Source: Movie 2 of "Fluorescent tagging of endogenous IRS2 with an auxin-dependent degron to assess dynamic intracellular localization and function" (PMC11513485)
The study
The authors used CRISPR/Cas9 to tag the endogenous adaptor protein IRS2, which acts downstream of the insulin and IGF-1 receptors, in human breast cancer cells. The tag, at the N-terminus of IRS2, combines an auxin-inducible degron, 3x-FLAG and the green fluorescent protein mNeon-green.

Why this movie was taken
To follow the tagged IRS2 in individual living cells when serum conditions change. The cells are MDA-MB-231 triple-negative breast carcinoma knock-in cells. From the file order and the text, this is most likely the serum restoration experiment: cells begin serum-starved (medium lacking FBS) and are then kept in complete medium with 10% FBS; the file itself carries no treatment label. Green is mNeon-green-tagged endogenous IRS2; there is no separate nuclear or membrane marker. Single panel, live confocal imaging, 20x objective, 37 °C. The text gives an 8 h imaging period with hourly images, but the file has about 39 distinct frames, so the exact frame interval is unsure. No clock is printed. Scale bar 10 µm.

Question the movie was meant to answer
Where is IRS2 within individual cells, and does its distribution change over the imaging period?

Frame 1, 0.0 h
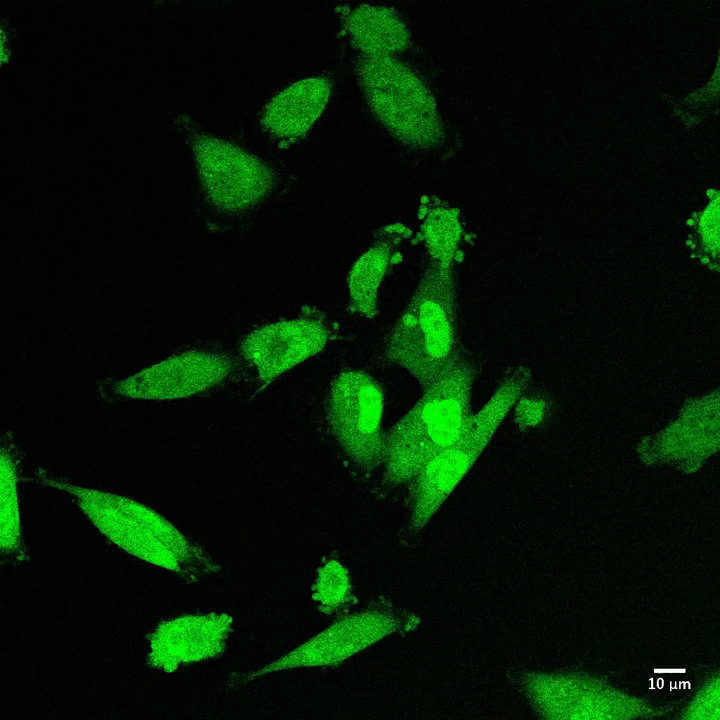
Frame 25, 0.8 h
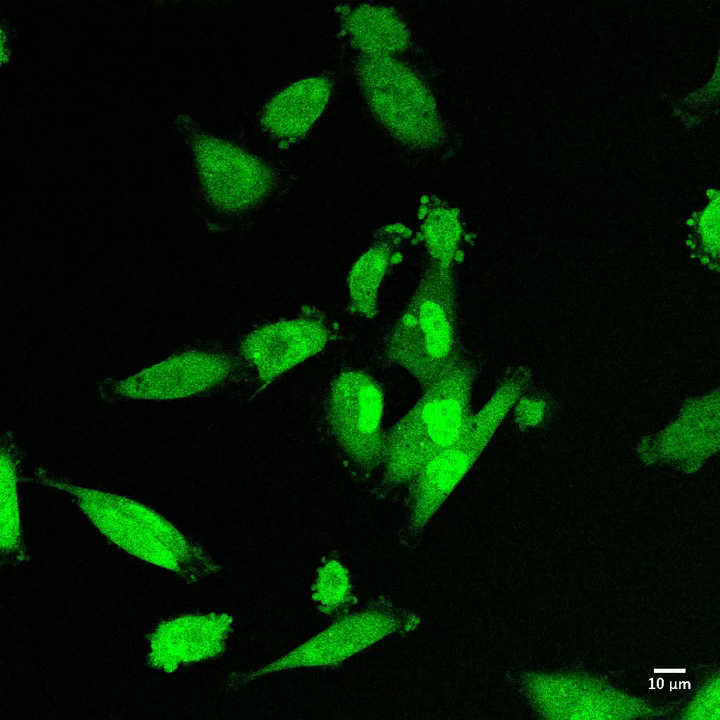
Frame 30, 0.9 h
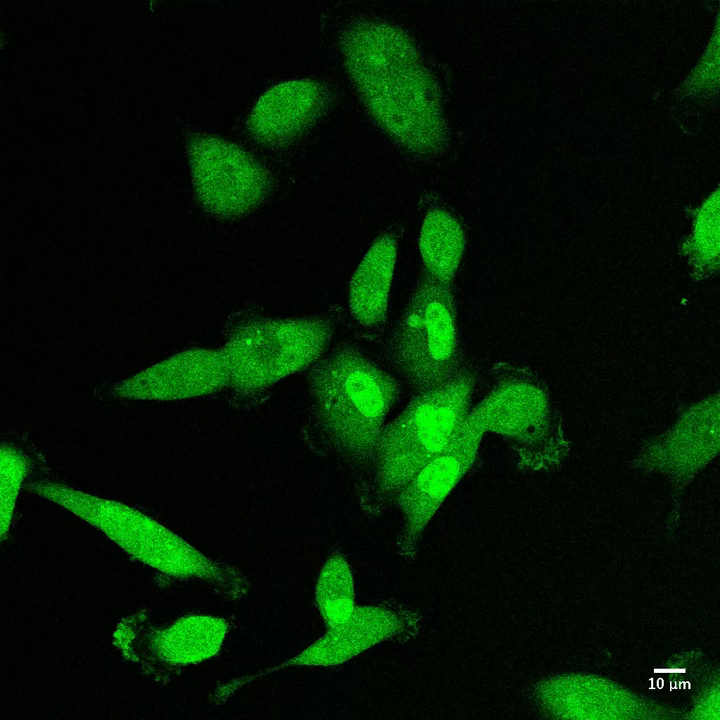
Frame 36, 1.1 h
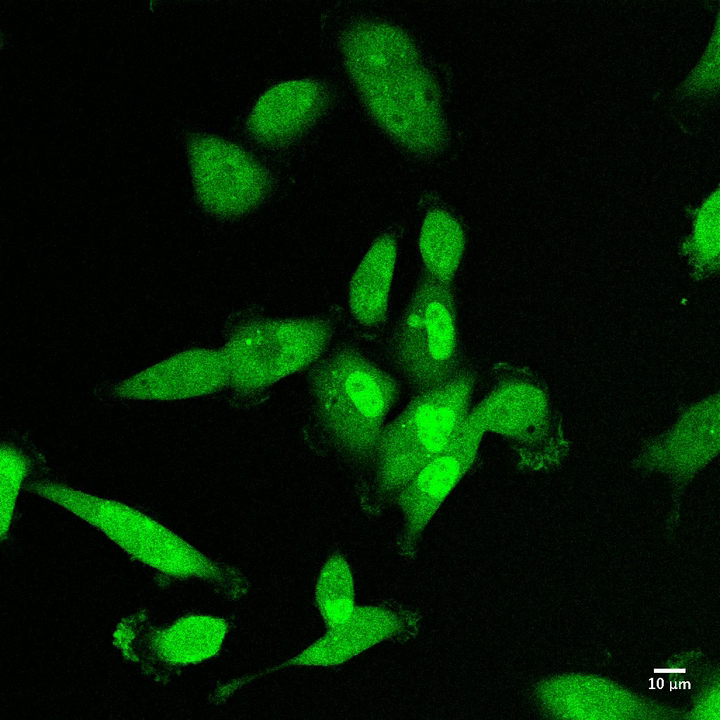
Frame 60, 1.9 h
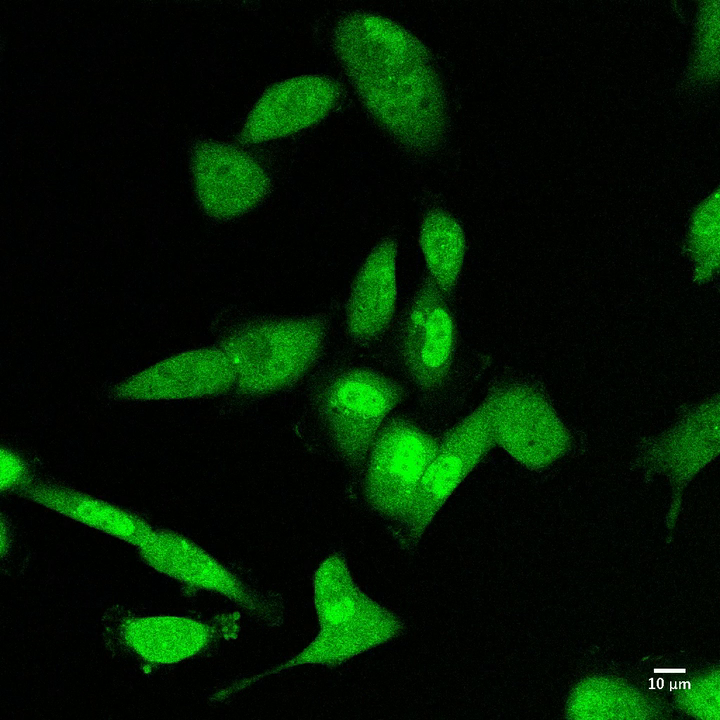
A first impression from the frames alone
Nuclear IRS2 declines over hours in several neighbouring cells, probably after serum return. Frames: across nine real images the enriched nuclei move the same way. By the notes' measurements the waisted nucleus loses about 35% of its signal, and nucleus-to-cytoplasm ratios fall in the teardrop and lowest cells while field brightness stays steady. Known: IRS2 is mainly treated as a cytoplasmic adaptor for insulin and IGF-1 receptors, so a regulated nuclear pool is not explained by that role. Inference: serum may favour export, slow import or weaken retention. The hours-long course suggests something slower than acute receptor signalling, such as cell-cycle re-entry, feedback phosphorylation or turnover. Nuclear flattening, cell thickness and focus contribute, especially in the lowest cell, where cytoplasmic brightening explains most of the fall.

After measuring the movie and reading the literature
Nuclear IRS2 fades after serum returns
In starved breast cancer cells given serum again, the signalling protein IRS2 clearly dimmed over eight hours in the nuclei of two of the four cells checked, a change the authors made this movie to show and already plotted; in the clearest cell the rest of the cell dimmed too.

What cannot be tested comes first: there is no starved-throughout control, inert fluorophore control, z-stack or nuclear marker, so this movie cannot show total nuclear IRS2 or why it changes.

IRS2 carries signals from insulin and IGF-1 receptors and is usually seen in the cytoplasm. Several starved breast cancer cells here begin with bright IRS2-filled nuclei. The first reader saw four fade and suspected serum return. Nuclear brightness clearly falls in two of the four, and the nucleus-to-cytoplasm ratio falls robustly in one.

The file contains nine hourly images. In the waisted cell, mean nuclear signal falls 36%, dropping every hour, but cytoplasm falls 27%. The ratio drops 12%, 17% or 22% depending on how cytoplasm is sampled. The teardrop nucleus loses 31% of its mean, yet area-integrated signal rises from 207 to 234 as an edge-on nucleus flattens, and its ratio trend is not significant across rings. The lowest cell loses 6-10%, starts partly saturated, and its ratio is flat or falling by method. The fourth nucleus dims while its ratio rises to 4 h, then is overlapped. Elsewhere two cells gain bright central patches from 2 h, which may be overlap or flattening. A uniform field-wide decline is therefore not shown.

Bleaching is unlikely: total field signal is steady. Flattening as blebbed cells spread contributes. Opposite experiments go the opposite way: serum removal raises the ratio in five of five hand-picked cells and leptomycin B in three of three. These support direction, not population size.

The source paper states that nuclear IRS2 decreases when serum is restored and cites this movie. Figure 3B shows this field with arrows on the waisted and teardrop cells and plots ten paired cells; I read nine falling and one rising. The authors add PI3K inhibition, export block and deletion of the putative export region, while leaving import and retention open. The supplement covers knock-in validation only. A later paper repeats the PI3K link in another line.

Seen: dimming of two nuclei and a falling ratio in one. Inferred, from the paper's evidence: serum and PI3K drive exclusion. Untested: whether dilution or loss adds to relocation in the waisted cell, where the cytoplasm dims too. The first reader's suggestion of cell-cycle re-entry or feedback is also untested. Nothing here goes materially beyond the published result, and novelty should score low.

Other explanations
1. Spreading and flattening as blebbed cells recover, lowering signal per confocal plane. For: waisted nuclear area +22%, teardrop area-integrated signal not reduced, cytoplasm dims in parallel. Against as whole cause: N/C also falls in the waisted cell and in most of the paper's cells. About 80% likely to contribute; about 20% to be the main cause in the named cells.
2. Whole-cell IRS2 loss in the waisted cell. For: nucleus and cytoplasm both fall. Against: no volume measure, so dilution is equally possible. About 25% as contributor.
3. Bleaching. Against: field sum steady, Movie 1 nuclei brighten under hourly imaging. Under 5% as main cause.
4. Focus change. Nuclear relative SD rises 0.09 to 0.15, partly an effect of lower signal and less saturation. Under 10% for the waisted cell; open for the lowest.
5. Saturation at 0 h. It hides part of a fall in teardrop and lowest nuclei and distorts starting ratios; it cannot create a fall in nuclear mean.

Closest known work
PMC11513485 (source, opened): nearest; same movie, cells and claim. Differs only in giving endpoint ratios rather than hourly separate intensities.
PMC13571430 (opened at keyword passages): PI3K-alpha inhibition raises nuclear IRS2 in PIK3CA-mutant MCF10A cells and cites the source; no serum-return course in the passages read.
PMC3941584 (opened at passages): a part of paralogue IRS-1 is nuclear; different protein, no serum shuttling in the passages read.
PMC8143631 (opened at passages): IRS2 is an APC/C substrate (abstract), relevant to turnover; no IRS2 nuclear shuttling in passages read.
Left as new: only the hourly, separate nuclear and cytoplasmic values in one clean cell, which is detail rather than a finding.

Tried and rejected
Threshold masks fail late in the lowest cell and from 5 h in the fourth. Three rings and fixed discs: all give a fall in the waisted cell's ratio; teardrop and lowest are method-dependent. '39 distinct frames' rejected: nine images. Bleaching rejected by field sum. Other Movie 2 cells were inspected for the same decline: nuclei are mostly indistinct at 0 h, so I could not measure them fairly, and two gain bright patches. Waisted-cell box sum (614 to 543) includes neighbours and was not relied on. A search for serum-driven nuclear IRS-1 export returned nothing relevant.

